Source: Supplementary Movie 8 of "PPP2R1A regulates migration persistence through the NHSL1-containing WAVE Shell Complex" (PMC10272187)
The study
The authors look for proteins that control how persistently cells migrate, working on the RAC1-WAVE-Arp2/3 pathway that builds branched actin in lamellipodia. Two proteins of interest are PPP2R1A, a scaffold subunit of the PP2A phosphatase, and NHSL1, a Nance-Horan Syndrome family protein.

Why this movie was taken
It is a fluorescence recovery after photobleaching (FRAP) experiment on both proteins at once. B16-F1 cells were transiently transfected with GFP-NHSL1 and mScarlet-PPP2R1A and imaged by spinning disk confocal (100x objective). Both fluorophores were bleached together for 1.2 s at time 0, in an extending lamellipodium. Left: GFP-NHSL1, grey. Middle: mScarlet-PPP2R1A, grey (label spelled "PPPR1A"). Right: merge, NHSL1 green, PPP2R1A magenta. A rectangle is drawn at the same place in each panel, yellow in the first two; the movie caption does not say whether it marks the bleached area or the area used for kymographs. The printed clock runs from -2.26 s to 31.64 s over 31 frames, about 1.1 s apart. Scale bar 10 µm.

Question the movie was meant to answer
After bleaching, does the signal of each protein return in the lamellipodium, and how do the two compare in time?

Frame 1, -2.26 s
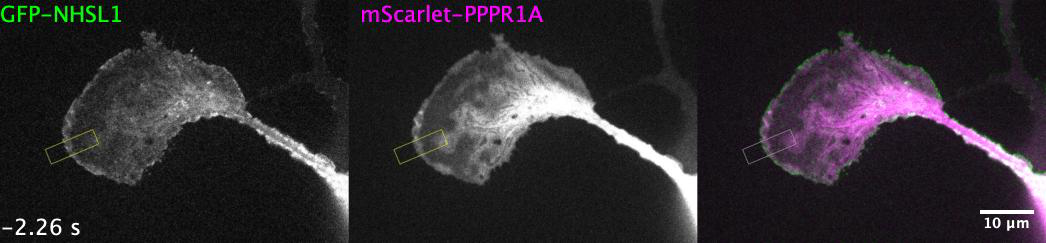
This B16-F1 melanoma cell has spread a broad, fan-shaped front, joined by a narrow stalk to a thicker part of the cell at the edge of the field. In such fronts, RAC1 activates the WAVE complex at the membrane, and WAVE turns on Arp2/3, which nucleates branched actin. Filaments growing against the membrane push it outward, while the network flows rearward and is disassembled. In other work on B16-F1 cells, NHSL1 sits at the very edge of lamellipodia and on vesicles, and binds the WAVE complex (PMC8478917); PPP2R1A scaffolds PP2A, a phosphatase that is largely cytosolic.

Before bleaching, GFP-NHSL1 lines much of the fan's convex margin as an uneven rim, with scattered puncta, perhaps vesicles, and a diffuse pool behind. mScarlet-PPP2R1A mostly fills the cytoplasm, strongest in the stalk and fan base, probably because the cell is thicker there. Dark threads and round gaps within it are probably organelles that exclude the protein. PPP2R1A also forms a clear band along the front. Near the rectangle the band is about 1.4 µm wide and two to four times brighter than the thin cytoplasm just behind it, and NHSL1 is broad there too. Some PPP2R1A may be held at the edge, but a thicker or ruffled rim would raise both proteins.

Bleaching will ask how quickly unbleached molecules replace each protein at the edge, by diffusion and by exchange on binding sites. One frame cannot show whether the edge is advancing.

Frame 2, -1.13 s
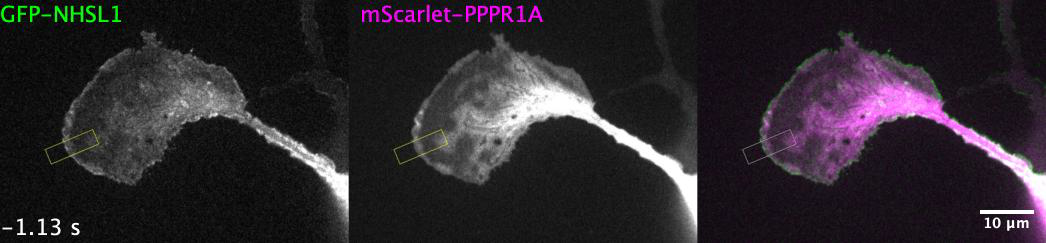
The cell holds a steady distribution of both proteins over this 1.1 s, with no clear advance or retraction of the front. That is expected: B16-F1 lamellipodia typically advance a few micrometres per minute, so the edge would move only about 0.1 µm or less between frames, too little to resolve here.

GFP-NHSL1 still lines the convex margin, and the brighter puncta near the fan base stay close to their former positions. Their small changes in shape and brightness are within frame-to-frame noise, so they do not show assembly or transport. PPP2R1A keeps both its cytoplasmic pool and its modest band along the front, so that band is not a one-frame fluctuation, though local thickness remains a possible cause.

A steady pattern does not mean the molecules are fixed. Binding and release could balance at the rim and leave its brightness unchanged, which is the turnover that bleaching can expose. This frame gives a second pre-bleach baseline.

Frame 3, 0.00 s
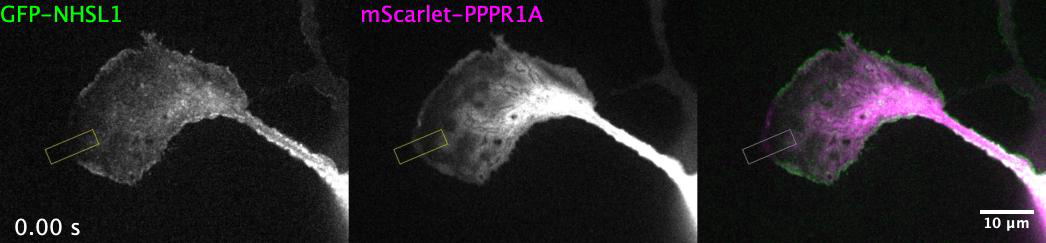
The laser has destroyed fluorescence in a stretch of the lamellipodium, so both proteins are probably still there but partly invisible. GFP-NHSL1 has lost its rim where the rectangle crosses the front and for about 7 µm along the margin toward the spiky projection, falling to roughly 15% of its earlier level, while the rim farther away persists. The bleached zone therefore extends well beyond the rectangle, which more likely marks a kymograph; in the companion single-protein movie the bleached area is outlined separately. The cell outline shows no collapse, although so dim a margin is hard to place.

mScarlet-PPP2R1A dims over a much wider area: it falls to about a third just behind the bleached rim and is still down by about a quarter 10 µm into the fan, but is unchanged near the stalk. (The empty background is also darker in this one frame, which exaggerates the loss by eye.) Mobile cytosolic protein can diffuse several micrometres during a 1.2 s bleach, so bleached molecules have probably already mixed with unbleached ones. The PPP2R1A rim keeps about half its signal where NHSL1 is nearly gone. This could reflect less complete mScarlet bleaching, or unbleached PPP2R1A already arriving; it does not yet show faster exchange. This frame sets the starting point for recovery.

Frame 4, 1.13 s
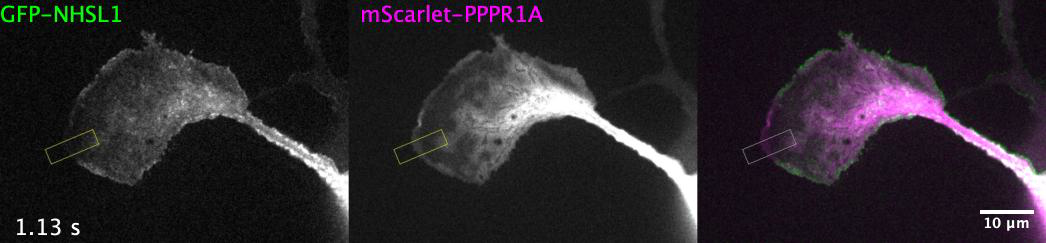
PPP2R1A is refilling the bleached front within about a second, while NHSL1 has made only a faint start at its rim. mScarlet-PPP2R1A rises from about a third to nearly half of its pre-bleach level in the cytoplasm just behind the margin, and from about half to 80% in the rim, where the merge now shows mainly PPP2R1A. This speed fits unbleached cytosolic molecules diffusing in from the fan and its base. It strengthens the idea that unbleached PPP2R1A reaches the edge early, although incomplete bleaching supplies part of the signal. Arrival also does not show binding, because freely diffusing protein would refill the same space.

GFP-NHSL1 stays nearly absent where the rectangle crosses the margin, but a weak line appears on the bleached stretch toward the spiky projection, where the rim rises from about 10% to 20-30%. Some free NHSL1 can therefore reach the edge quickly. Most bleached NHSL1 probably still occupies edge sites, so further recovery would have to wait for release and replacement. NHSL1's interior puncta vary too much between single frames to be read as turnover.

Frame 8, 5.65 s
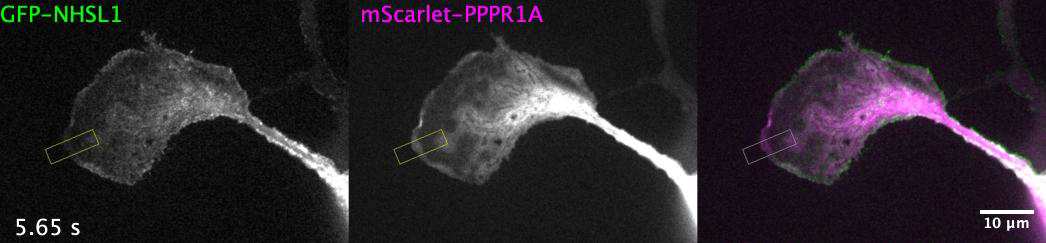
PPP2R1A brings its edge band back to about its pre-bleach brightness and refills the thin cytoplasm behind it to roughly two-thirds, with the rise slowing through the interval. Fast entry followed by a slower phase fits diffusion from the large cytosolic pool in the fan; recovery behind the rim may stop short because much of that pool was itself bleached. The edge band is rebuilt within seconds, as expected if PPP2R1A binds there only briefly, although a thicker, ruffled edge filled by free protein would look similar. Beside the rectangle, on the side toward the spiky projection, the band has become a narrow bright stripe.

GFP-NHSL1 recovers less. Overall its bleached rim regains only about 37% of its earlier level, and PPP2R1A still dominates the merge. Toward the spiky projection most of that return has come quickly, to about 40%, while where the rectangle crosses the margin NHSL1 climbs more slowly, to about a third. Some NHSL1 probably exchanges fast, from the free pool, while the rest is replaced more slowly. The bleached margin moves by no more than about 0.2 µm, so new protrusion is unlikely to explain the returning signal.

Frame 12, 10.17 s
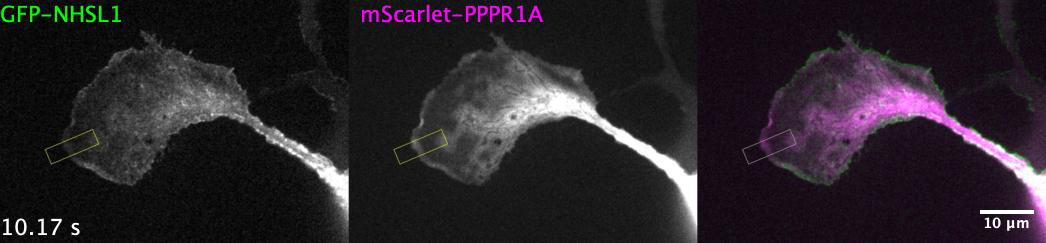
PPP2R1A now rises very little in the cytoplasm behind the bleached margin, but keeps gathering at one part of the edge, while NHSL1 still slowly refills. Where the rectangle crosses the front, the mScarlet-PPP2R1A rim brightens from near its pre-bleach level to about a third above it. Replacing bleached molecules cannot by itself overshoot the starting level, so more protein has collected there, probably in a thickening or ruffled edge, with added binding possible. Next to it, toward the spiky projection, the bright stripe begins to fade.

GFP-NHSL1 gains about a tenth of its pre-bleach level at the rectangle and at the flank on the other side, but little toward the projection, and PPP2R1A still dominates the merge. The gain fits slow replacement of bleached molecules at edge sites, probably limited by their release, although NHSL1's smaller free pool could also slow it.

Dark, thread-like gaps in PPP2R1A shift and bend in the fan base while the larger round ones stay nearly in place. This supports mobile organelles, perhaps mitochondria, excluding the protein, and is unrelated to recovery. The bleached margin does not advance; near the fan's corner the front starts to edge outward.

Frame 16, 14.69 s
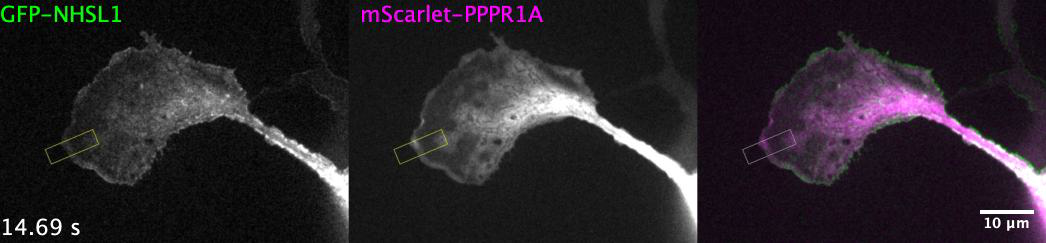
Neighbouring parts of the front now behave differently: the unbleached margin near the fan's corner protrudes, while the bleached stretch does not. Beside the corner the edge advances about 0.3 µm in 4.5 s, near 4 µm/min and typical of B16-F1 lamellipodia, and NHSL1 lines it brightly. Toward the spiky projection the bleached margin instead slips slightly inward, carrying its PPP2R1A stripe with it as the stripe fades. The cell is thus still building lamellipodium, but not along the bleached edge, where new membrane cannot account for recovery.

GFP-NHSL1 is still gaining slowly where the rectangle crosses the margin, reaching about half of its pre-bleach level, but has stalled near 45% toward the projection. PPP2R1A still dominates the merge there. Almost 15 s is ample for free protein to diffuse a few micrometres, so slow release of bleached NHSL1 from edge sites remains the likelier limit, though a small supply of unbleached NHSL1 could contribute.

mScarlet-PPP2R1A levels off behind the margin, as expected if its accessible bleached and unbleached molecules have largely mixed. Its patch at the rectangle stays well above its pre-bleach level.

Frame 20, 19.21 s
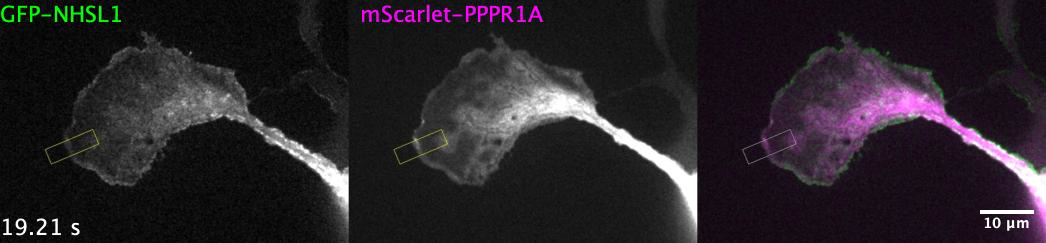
The bleached edge begins to pull back at the rectangle, by about 0.3-0.4 µm over these 4.5 s, while the front beside the fan's corner advances another 0.2 µm. By now that corner stretch has gained about 0.8 µm since 5.65 s, so protrusion and retraction run side by side a few micrometres apart, perhaps reflecting local differences in actin assembly, adhesion or membrane tension that nothing here reports.

GFP-NHSL1 still marks the bleached margin only faintly. It creeps up to nearly 60% of its pre-bleach level at the rectangle and stays near 45% toward the spiky projection, so PPP2R1A still dominates the merge. A deficit lasting nearly 20 s favours edge sites that hold NHSL1 for many seconds, although a small unbleached supply remains possible.

mScarlet-PPP2R1A keeps its bright patch at the rectangle, but its stripe toward the projection continues to fade, more than imaging bleaching explains. That rim is therefore probably thinning as it retracts, which would also lower NHSL1 there. The fan base is slightly dimmer than at 14.69 s, through imaging bleaching or continued mixing with bleached molecules.

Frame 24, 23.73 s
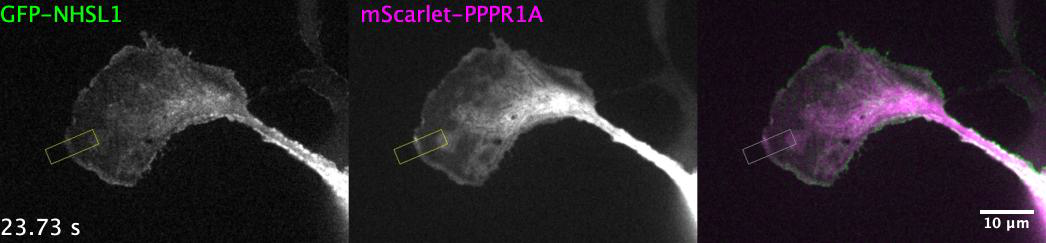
The bleached rim changes little in NHSL1 over these 4.5 s, and PPP2R1A stays near its plateau behind the margin. GFP-NHSL1 is still faint where the rectangle crosses the margin, at just under 60% of its pre-bleach level nearly 24 s after bleaching, so most exchange there is slow.

Unbleached edges serve as a control within the same cell. NHSL1 still outlines the concave sides of the fan, including their short, spiky projections, and dominates the merge there. Imaging bleaching alone therefore cannot explain the local deficit, and NHSL1 on neighbouring edges has not spread along the membrane fast enough to fill it. Slow release from edge sites fits best, though a limited free pool remains possible.

mScarlet-PPP2R1A keeps its bright edge patch at the rectangle, while its stripe toward the large spiky projection has nearly gone. Its thread-like gaps in the fan base rearrange slightly, probably as organelles move. The corner of the front has stopped advancing and the bleached margin sits slightly behind its earlier position, so the same stretch of edge is still being compared, but it is not a static one.

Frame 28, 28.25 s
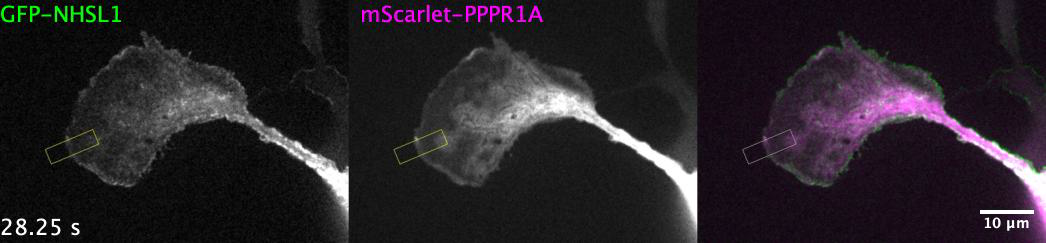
The PPP2R1A patch at the bleached edge begins to shrink, while NHSL1 still refills by small steps. mScarlet-PPP2R1A at the rectangle looks weaker and smaller than at 23.73 s, beyond what imaging bleaching explains, as the margin there pulls back a little further. With the cytosolic pool already mixed, this probably reflects local thinning, a relaxing ruffle or fewer bound molecules, rather than a reversal of recovery. Patch brightness is therefore a poor measure of binding on its own. Far from the bleach, beside the spiky projection, a short arc of PPP2R1A starts to brighten as that edge draws back.

GFP-NHSL1 remains faint and broken where the rectangle crosses the margin, although it edges up to about two-thirds of its pre-bleach level there, and the front just beyond the bleached stretch keeps a clearer rim. Toward the projection it stays near 40%. A deficit that outlasts 28 s again favours edge sites that release NHSL1 slowly, with a limited unbleached supply still possible.

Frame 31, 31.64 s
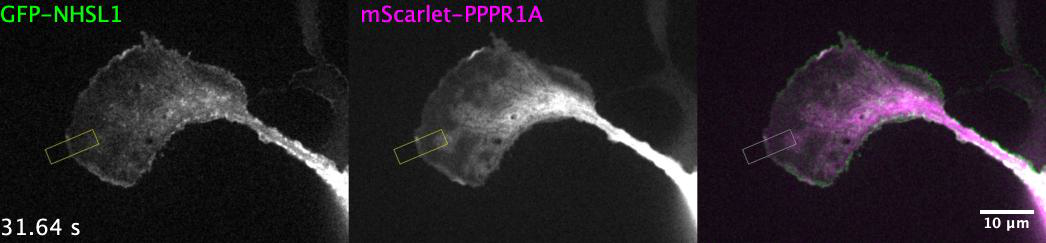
The bleached edge ends the movie with NHSL1 still depleted: GFP-NHSL1 remains faint and patchy where the rectangle crosses the margin, with a clearer rim just beyond, while PPP2R1A's patch there fades further. Over about 32 s, PPP2R1A refilled the front mostly within seconds, whereas NHSL1 returned to roughly 40% of its pre-bleach level toward the spiky projection and 60-70% nearer the fan's corner. This fits a large, mobile PPP2R1A pool and NHSL1 held longer at edge sites, although limited unbleached NHSL1 remains possible. Toward the projection the PPP2R1A rim has also dropped to about half, so part of NHSL1's shortfall there is a thinning, retracting edge. The difference suggests that most PPP2R1A does not travel in a stable complex with edge-bound NHSL1, but brief binding, or a complex holding a minority of it, is still possible.

Two short arcs of margin away from the rectangle brighten in mScarlet-PPP2R1A over these 3.4 s: one beside the spiky projection, where NHSL1 rises too, and one near the fan's corner. Both stretches draw back by about 0.2-0.3 µm as they brighten, which suggests the edge folding into a ruffle that piles up protein; recruitment is an alternative. The rectangle's margin also retracts, ending about 0.8-1 µm behind its most advanced position.

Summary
The front of this B16-F1 cell carries two proteins in different states. GFP-NHSL1 is concentrated in a rim at the membrane, where other work shows it binding the WAVE complex (PMC8478917). mScarlet-PPP2R1A mostly fills the cytoplasm, with a band along the front that near the rectangle is two to four times brighter than the thin cytoplasm behind it. Both distributions were steady before bleaching (-2.26 and -1.13 s).

At 0 s, bleaching cut the NHSL1 rim to about 15% over roughly 10 µm of margin and dimmed PPP2R1A more than 10 µm into the fan, as expected if PPP2R1A diffused during the 1.2 s bleach. PPP2R1A began refilling by 1.13 s. By 5.65 s its rim was back near the pre-bleach level and the cytoplasm behind it at about two-thirds, with only slow gains later. NHSL1's rim was at about 37% by 5.65 s. It then crept upward at the rectangle, to 60-65% by the end, but stalled near 40-45% toward the spiky projection. NHSL1 is therefore probably held in large part at edge sites for many seconds, while most PPP2R1A is mobile. The bleached margin did not protrude after the first few seconds, and later retracted, so new protrusion is unlikely to explain either recovery.

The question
Both proteins return, at different speeds and to different extents. Behind the edge, PPP2R1A recovers with a time constant of about 5 s; at the edge it is faster, 3-4 s or less (1.13 and 5.65 s). NHSL1 recovers with about 12-15 s at the rectangle and the flank toward the fan's corner. Toward the spiky projection it returns quickly but only to about 40%, so NHSL1 seems to have a fast fraction and a slow or unexchanged one. These values are corrected for fading elsewhere in the fan, but come from one cell. The companion movie of GFP-PPP2R1A alone also recovers half its loss in about 1 s and nearly all by 5 s, so fast return is not peculiar to this cell or to mScarlet.

The mechanism is answered only partly. PPP2R1A's return mixes diffusion with any exchange at the edge, and its rim overshoots to about 1.4 times its pre-bleach level at the rectangle (10.17-23.73 s), which exchange alone cannot do. NHSL1's slow return could reflect slow release or limited unbleached supply, and toward the projection the retracting rim loses PPP2R1A as well, so the NHSL1 shortfall there is partly a thinner edge. The result argues against most PPP2R1A being stably bound to edge NHSL1, but not against brief binding or a minority complex; other work describes PPP2R1A as a partner of an NHSL1-containing WAVE-like complex (PMC13578402).

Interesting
NHSL1 outlines the fan's concave sides and spiky projections, where PPP2R1A shows little enrichment (merge, 23.73 s). NHSL1 may therefore occupy edges without concentrating PPP2R1A. I am fairly sure of the pattern, less of its meaning, because a thin rim is easily masked by bright cytoplasm. Edge profiles normalised to a volume marker, with a WAVE marker, would test it.

PPP2R1A edge brightness changes locally within seconds. The patch at the rectangle grows and then weakens by 28.25 s, and two arcs away from the rectangle brighten by 31.64 s as their margins draw back; NHSL1 rises in the one beside the spiky projection. Ruffling or folding is likely, and recruitment is possible. A free fluorescent protein or membrane marker imaged alongside would separate them.

The front is not moving as one. Near the fan's corner it advances about 0.8 µm between 5.65 and 19.21 s, over 3 µm/min, while the margin at the rectangle retracts 0.8-1 µm between about 13 and 31.64 s and the bleached stretch toward the projection also slips inward. I am fairly sure of these movements, less of their cause: ordinary protrusion-retraction cycles would do it, and light damage to the bleached stretch is possible. Unbleached margins on the concave and upper sides retract too, which favours ordinary behaviour. Longer kymographs from bleached and mock-bleached fronts would decide.

